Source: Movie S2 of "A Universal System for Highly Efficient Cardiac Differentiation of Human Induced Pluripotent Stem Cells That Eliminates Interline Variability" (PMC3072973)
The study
The authors vary culture conditions step by step to direct human embryonic stem cells and human induced pluripotent stem cells (hiPSC) towards the cardiac lineage. Single cells are aggregated, 5000 per well, into human embryoid bodies (hEB), taken through a series of media, and moved on day 4 to tissue-culture-treated U-bottom wells, where they can adhere. hEB are examined by eye under the microscope on day 9.

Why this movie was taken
It shows an hEB from the hiPSC line iPS(IMR90)-1, made from fetal lung fibroblasts with lentiviruses, on day 9 of differentiation. The text cites it where a higher polyvinyl alcohol concentration (4 mg/mL) is combined with 5% oxygen on days 0-2; the caption itself does not state the condition. Single panel, transmitted light, with no fluorescent marker or stain mentioned; the hEB is the large dark mass. No clock is printed and the frame interval is not stated. Scale bar 200 µm.

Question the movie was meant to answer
What, if anything, does the hEB do over time at day 9, and in which parts of it?

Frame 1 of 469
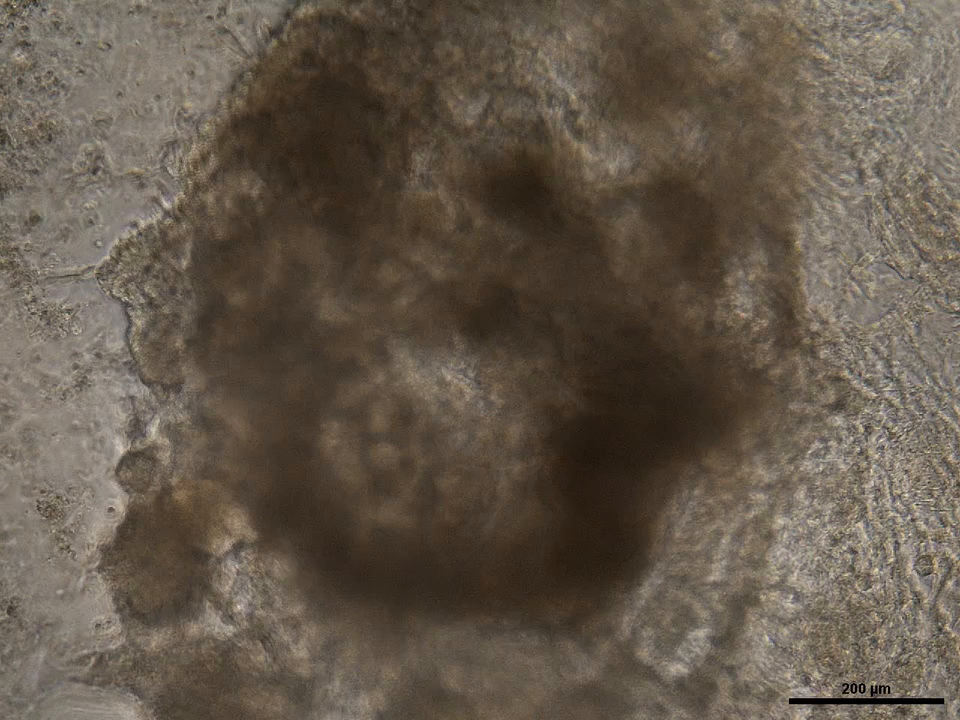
This human embryoid body is a multilayered tissue that iPS cells built after 5,000 of them were forced into one aggregate, and by day 9 it has anchored to the well and spread. In comparable cardiac protocols, BMP, Activin/Nodal, Wnt and FGF signals push such cells through mesoderm to cardiac progenitors, and the first cardiomyocytes begin beating at about this age. In those cells, spontaneous depolarisation and calcium entry, amplified by release from internal stores, drive actin and myosin to shorten sarcomeres; gap junctions pass the excitation on, so a connected patch pulls as one.

Without a marker, cell identity cannot be read here, and the test is mechanical: does any part move rhythmically, and does it actively contract or get dragged by its neighbours?

The body is roughly 800 µm across and uneven in thickness, with dense regions that block light around a thinner, more translucent interior. Along one flank, elongated cells have spread into an aligned, probably stromal, sheet. The opposite flank is more sharply bounded and carries several lobes, including a bud about 50 µm wide above a larger dense one, beside sparse ground with scattered granular clumps, probably dead cells. One still frame cannot show beating, so contractile state remains open.

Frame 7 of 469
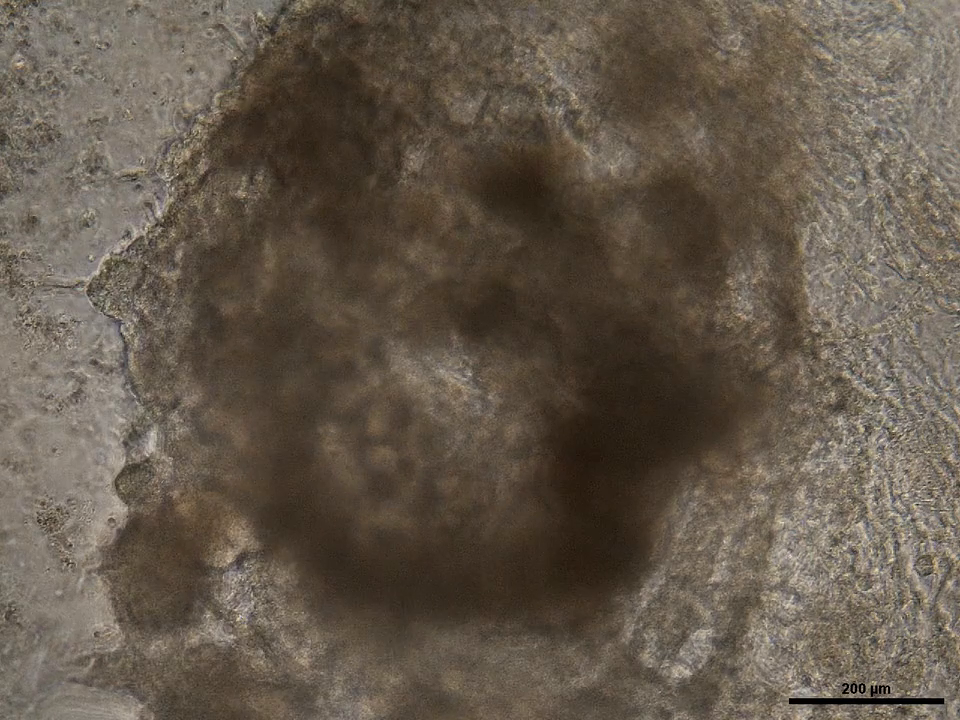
The embryoid body now shows its first mechanical activity. Its lobed, sharply bounded flank swings outward and along the edge by about 22 µm at the tip, and the small bud beside it shifts by about 16 µm. Nearly all of this occurs before frame 5, with the flank about halfway at frame 3, and the tissue then holds still through frame 7. Part of the opposite flank moves outward too, by about 8 µm, while the dense interior, the aligned sheet and bare dish barely move, so the border recoils away from a still centre rather than the whole dish drifting.

Such a step and pause fits muscle better than crawling or growth, which should creep steadily. The border was probably held in by contracted cells at the start and is now relaxing, as calcium is pumped back into stores and stretched neighbours recoil. A pull from elsewhere could look similar. The thin strand at the tip and the granular clumps beside the flank shift along with it, so the edge may be carried passively. Only a return stroke, repeated, would establish beating.

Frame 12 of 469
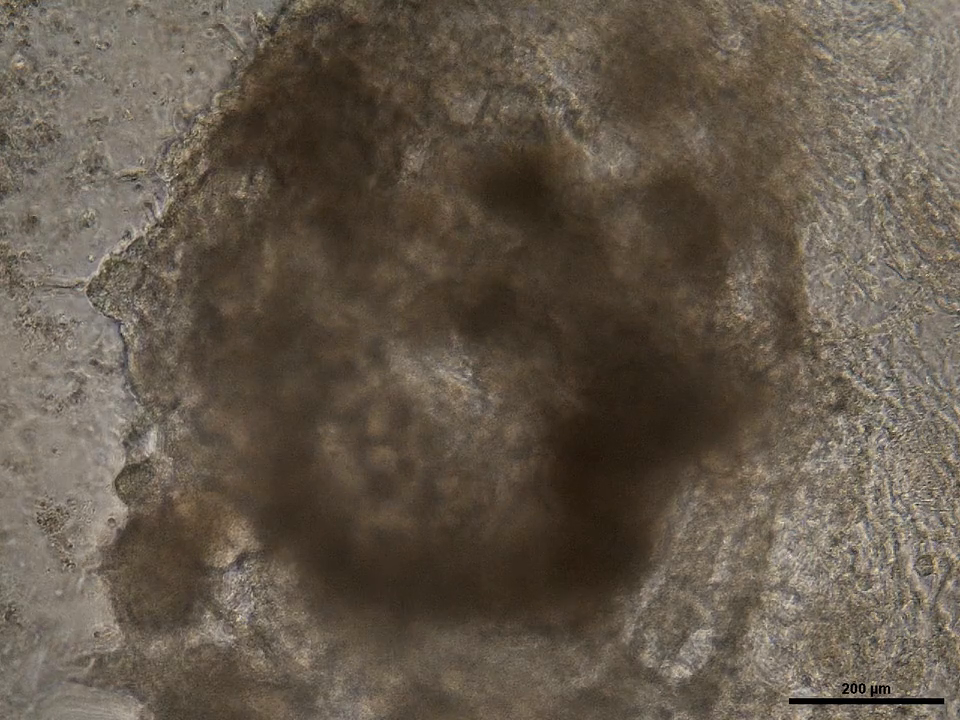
The embryoid body stays at rest: the lobed flank keeps the outward position it reached before frame 5, and its tip, the small bud, the dense interior and the aligned sheet shift by less than 1 µm through frame 12, although frames 7–10 repeat one picture, so the stillness is sampled only a few times. The tip settles outward by about half a micrometre and does not slip back, which weakens spreading or migration as the cause of the earlier step and fits tissue coming to rest at a position set by its own elasticity and attachments.

If cardiomyocytes drove that step, this would be the quiet phase between beats. Cytosolic calcium would be low and the cross-bridges largely disengaged, while pacemaker-like cells drift slowly back toward threshold; none of this is visible in transmitted light. A single passive shift to a new stable position would look the same so far, so beating still depends on seeing the flank pulled inward again and released.

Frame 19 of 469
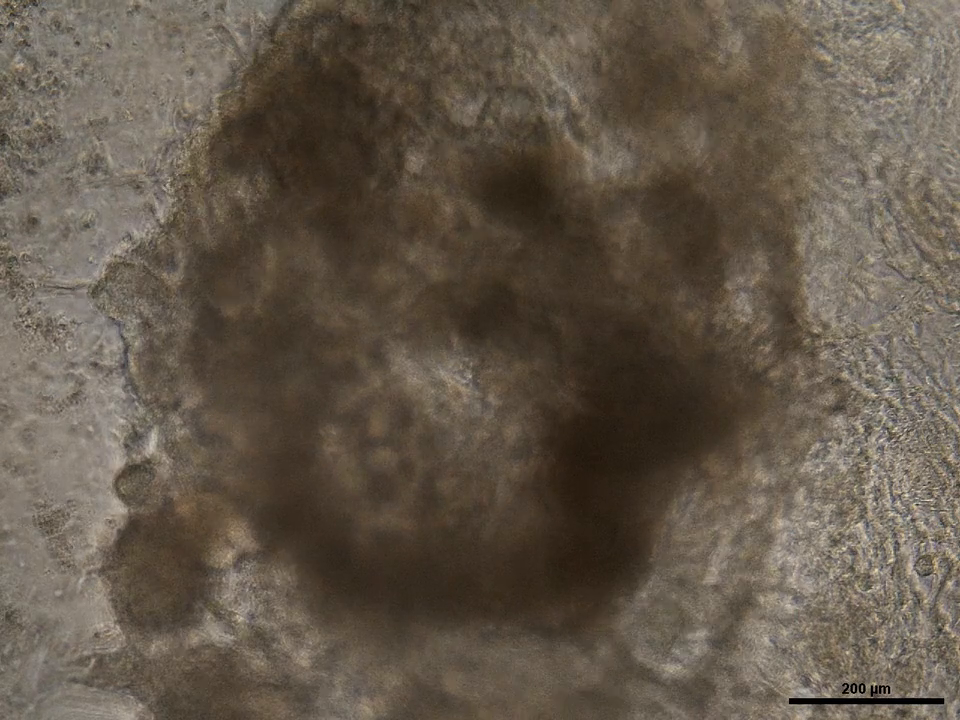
The embryoid body breaks its rest with a second abrupt movement, and this one begins away from the lobed flank. It holds still through frame 17; then, by frame 19, the translucent folds beside the dense lower mass are pulled 9–12 µm toward the body and lose definition. A thin central strip near the far border shifts by about 4 µm. The lobed flank has hardly responded: its tip moves less than 2 µm and the bud not at all. The outer aligned sheet and the loose clumps on the dish stay put, so the tissue itself is moving.

A long pause followed by sudden local shortening supports a beat caught near its start. Calcium would be rising first in contractile cells in or near the folds, with cross-bridges pulling there before the rest of the body is engaged. The movement therefore extends beyond the flank emphasised earlier. Whether the folds generate force or are dragged by hidden neighbours is unclear, and some blur may come from tissue tilting out of focus. Full inward pull and release are still needed.

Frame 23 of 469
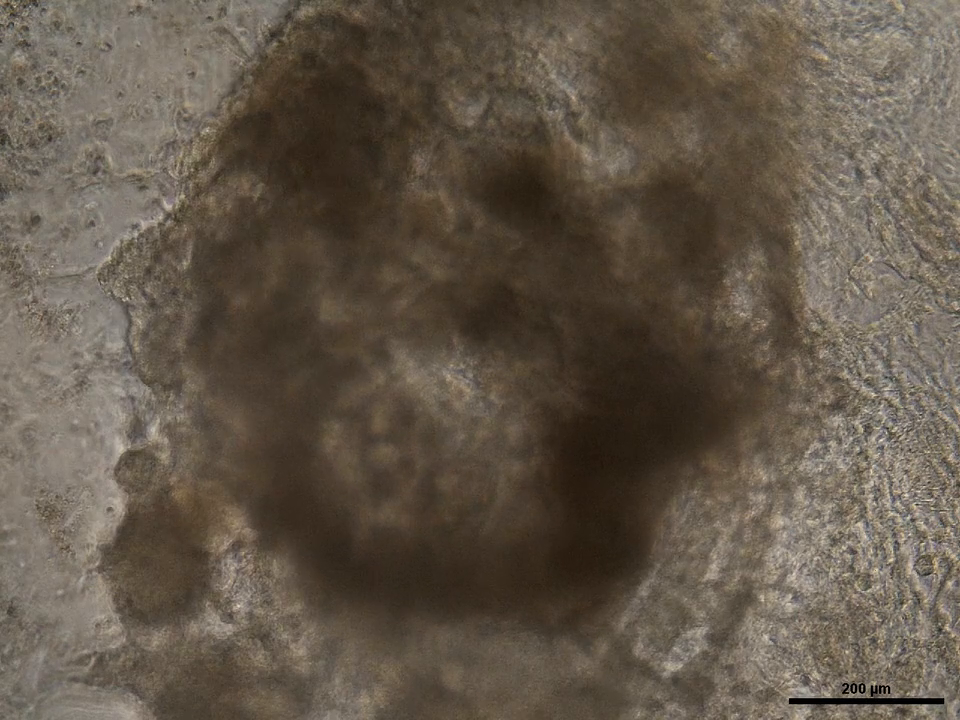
The embryoid body now makes the missing return stroke. Its lobed flank holds still through frame 20, then snaps back by frame 21: the tip is pulled inward and along the edge by about 23 µm and the small bud follows by about 17 µm, as far as they moved out at the start. This supports the reading that the opening frames caught a contracted state that then relaxed, and makes a one-way slip or crawling unlikely. The flank stays drawn in through frame 23.

The pull now converges from around the border: part of the opposite flank comes in by about 10 µm and the folds, which moved first, stay drawn in, while the dense interior shifts by less than 3 µm. Probably, coupled cardiomyocytes have reached peak calcium, with cross-bridges shortening their sarcomeres. The large lobe's outer edge moves only about 4 µm while its inner side moves about 16 µm, so it seems anchored. Granular clumps beside the flank travel nearly as far as the bud, so they are probably tethered to it, whereas the distant sheet stays fixed, arguging against stage drift. The force source remains hidden; the thin margin may be passive. One cycle is now visible, but rhythm requires another.

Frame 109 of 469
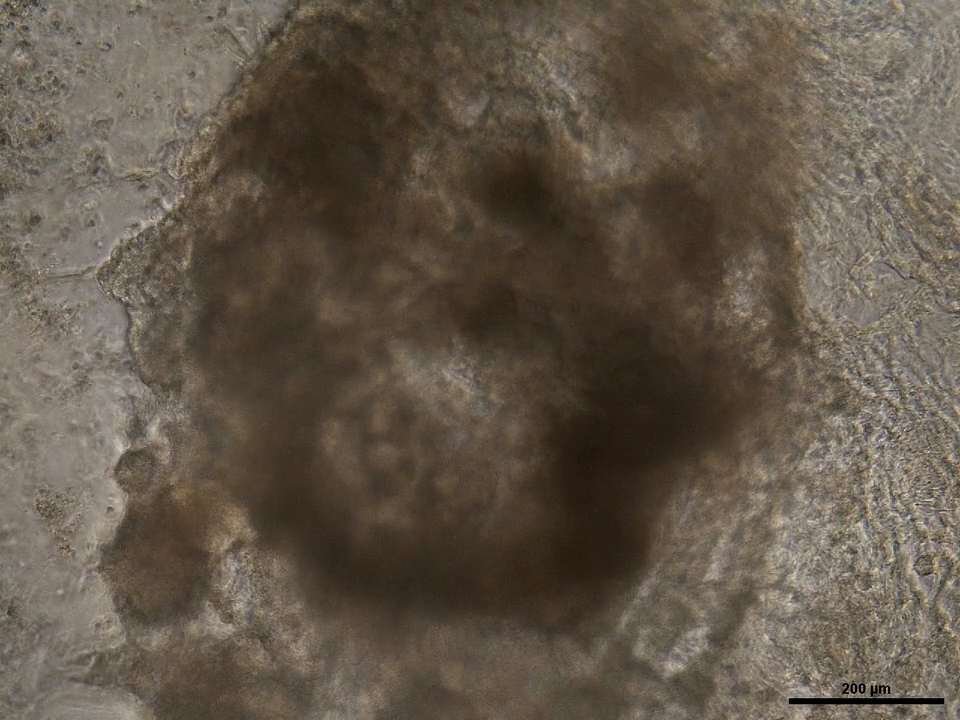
The embryoid body is now contracting repeatedly, which establishes beating. Its flank is released by 27, drawn in again at 42–44 and released by 50. It is then pulled in at 83, let out from 91, and pulled in once more at 105 and held to 109. The bud travels about 17 µm in each full contraction.

The apparent long rest between 50 and 83 is not evidence of a pause, because frames 58–74 repeat one picture. At 75 the flank is half drawn in while the folds are nearly relaxed. That matches a beat being released, as at frame 48, and not one beginning, when the folds move before the flank. A beat probably went unrecorded.

Cardiomyocytes are the likely motor, although no marker confirms them. Pacemaker-like cells would trigger each calcium rise, and a sustained action-potential plateau could explain the held contraction. The folds move before the flank at 39 and 103, but together with it at 83.

The drawn-in flank at 109 nearly matches frame 23, so the tissue recoils elastically without lasting displacement or obvious growth. The large lobe's outer contact barely moves while its inner side deforms, supporting anchorage there. The force source remains unresolved.

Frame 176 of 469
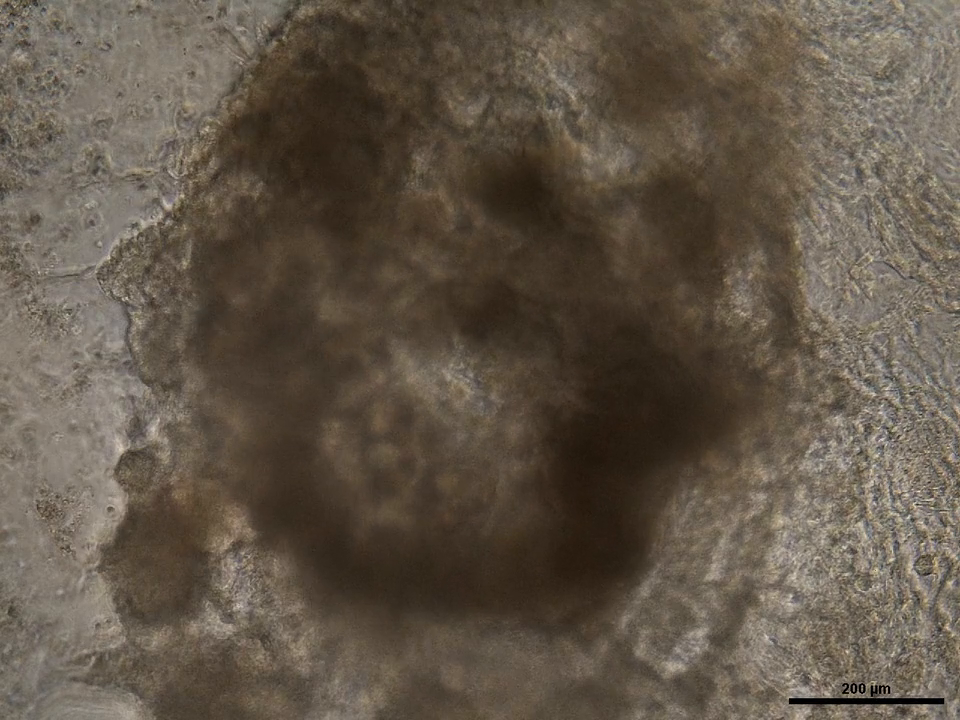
The embryoid body keeps beating with little change in strength or timing, so its contractile tissue has not visibly tired or remodelled. The lobed flank is pulled in at about 128, 150 and 174, intervals of 22–24 frames, and the small bud travels about 17 µm each time, mostly along the edge, ending almost where it lay at frame 109.

The return outward has two stages. After 154 about two-thirds of the bud's displacement is lost by 156, and the last 6 µm fades over roughly ten frames, whereas the pull at 174 is nearly complete within two. That asymmetry fits muscle: calcium release probably engages cross-bridges abruptly, whereas calcium reuptake and elastic recoil take longer.

The folds beside the dense lower mass move before the bud at 125 and 172, much as at frame 19, though at 150 no order is resolved. They also relax earlier, already drawn back by 154 while the bud is fully in. Leading in both phases suggests that tissue near the folds is activated first, although tilt could contribute to their blur. The distant sheet remains still.

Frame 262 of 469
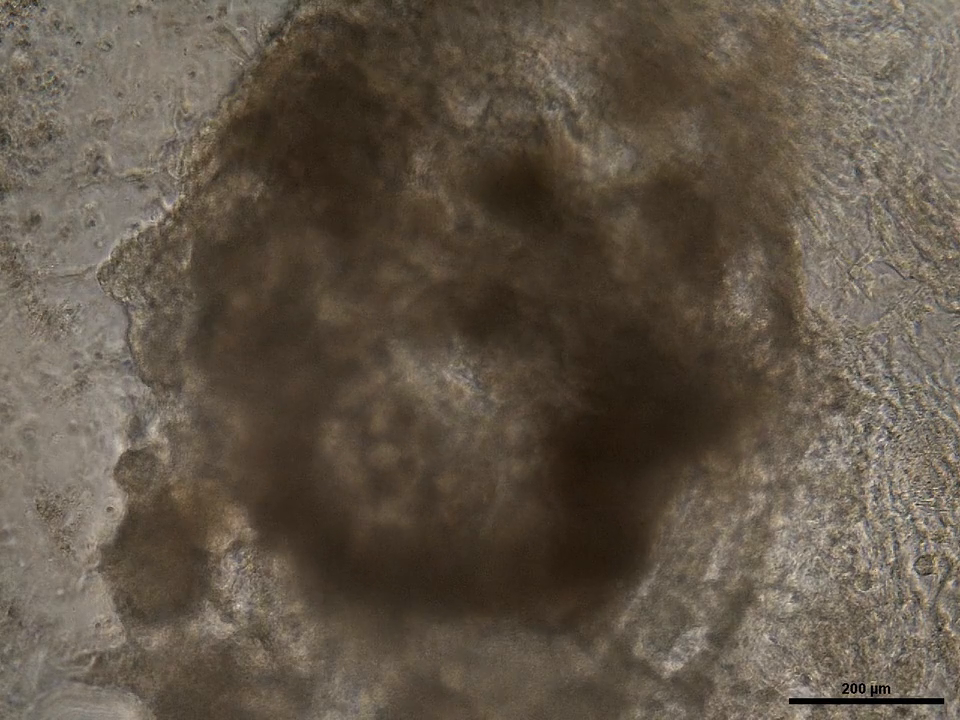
The embryoid body is still beating, and its contractile tissue looks unchanged. Drawn in at frame 262, the lobes, margin, dense interior and aligned sheet match frame 176 to within about 1 µm, and the bud still travels about 17 µm, so there is no visible fatigue, growth or loosening of attachments. Contractions begin at about 195, 217, 240 and 260, intervals of 20–23 frames, which suggests a stable pacemaker probably controls them.

Release again has a fast and a slow stage: the bud recovers most of its displacement between 244 and 248, then creeps the last 2 µm until about 256. Held tension followed by quick release fits a sustained calcium plateau and then reuptake, with slower elastic recoil behind it.

The folds beside the dense lower mass are already drawn in at 258 while the bud has not moved, and they lead at 193 and 215 too; at 240 the two move together. They also relax about two frames earlier. The sequence could reflect conduction from one region to another or local mechanics, but tilting tissue could add blur and the force source remains unresolved.

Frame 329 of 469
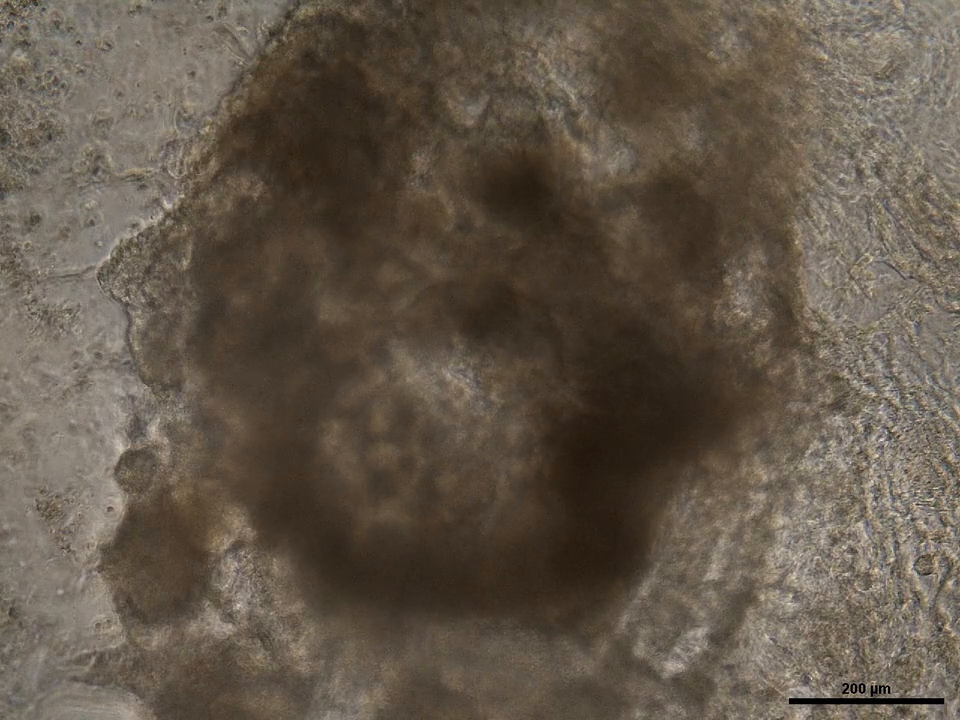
The embryoid body keeps the same beat, and its contractile tissue shows no sign of tiring or remodelling. In the contracted phase the flank, bud, dense interior and sheet match frame 262 closely. Contractions begin at about 282, 305 and 327, spaced 22–23 frames apart, and the bud still travels about 17 µm.

In other cultures, skeletal myotubes often twitch irregularly, so this even rhythm favours cardiomyocytes, probably paced by a stable group of spontaneously firing cells. Slow smooth muscle is harder to exclude by speed, because frames alone give no beats per minute.

At 325 the folds beside the dense mass are already drawn in by about 10 µm and the flank's tip is only blurring inward, while the bud has moved about 1 µm. The folds lead in all three beats here, and they also relax first, being mostly drawn back by 309 while the bud is fully in. The dense interior between them stays nearly still, so a pull from the folds is unlikely to be carried straight across to the bud. The flank probably has its own shortening tissue, activated slightly later, although frame spacing is too coarse to measure a conduction delay.

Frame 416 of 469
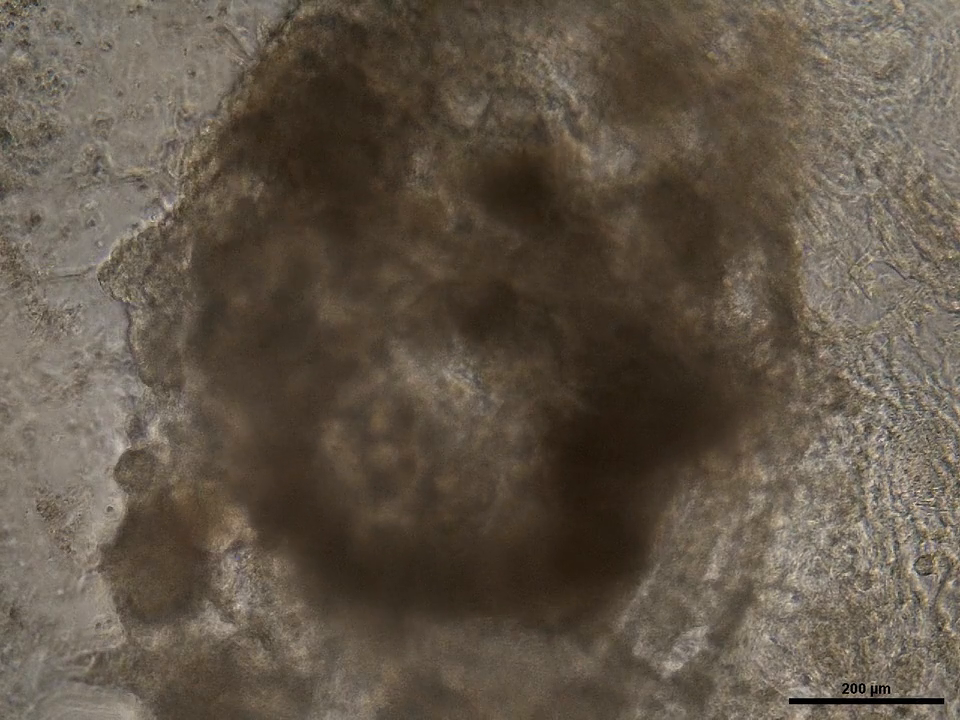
The embryoid body repeats the same contraction and release, and its tissue has not visibly changed. In the drawn-in state, the flank, bud, dense interior and aligned sheet match frame 329 to within about 1 µm, so there is no sign of fatigue, growth or detachment. Contractions begin at about 346, 370, 392 and 416, and the bud travels about 17 µm in each.

The intervals are 19–24 frames, so the pacing is steady but not perfectly even, within a resolution of about two frames. The attached tissue probably recoils elastically between beats as calcium falls.

At 414 the folds beside the dense mass are drawn in by about 10 µm before the bud moves, but at 346, 370 and 392 both arrive together, so the lead is sometimes shorter than the frames can show. The folds still relax first in every beat. Between folds and flank the dense interior stays nearly still, so the bud is probably carried by tissue shortening just inside its own flank and not dragged from the far side. Tilting tissue remains possible and the force source is still unseen.

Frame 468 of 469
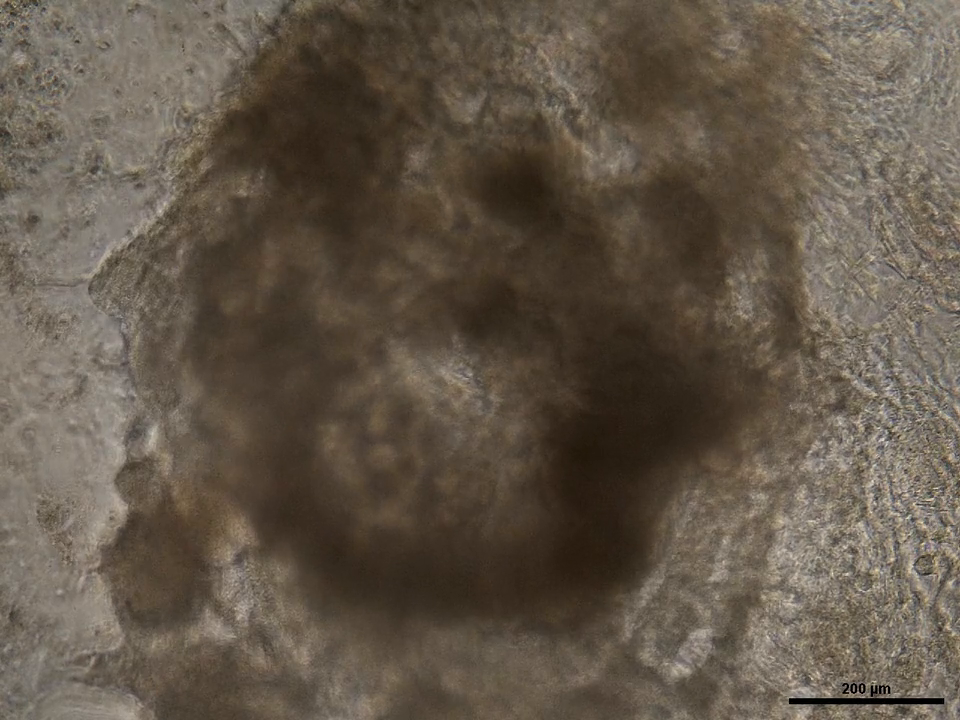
The embryoid body completes two more beats and ends the movie relaxing, so the difference between 416 and 468 is one of phase, not lasting change. Its flank is pulled in at about 436, rests outward from 446 to 457, is pulled in again by 460, stays in through 465 and is largely released by 468. The contraction at 460 falls two periods of about 22 frames after that at 416, fitting steady pacing.

The contracted phase spans about 6–8 frames, against at least 12 at rest. Probably, cardiomyocytes hold tension while calcium stays high, then reuptake and cross-bridge detachment let stretched tissue recoil. At 468 the tip and bud are still about 4–5 µm short of their resting positions, in the slow tail of release.

The folds and bud arrive together at 436 and 460, but at 464 the folds are already partly relaxed while the bud is at full displacement, so the order survives in the release. Beating displaces the lobed flank most, while the dense interior, the large lobe's outer contact and the distant sheet stay nearly fixed; the force source remains hidden.

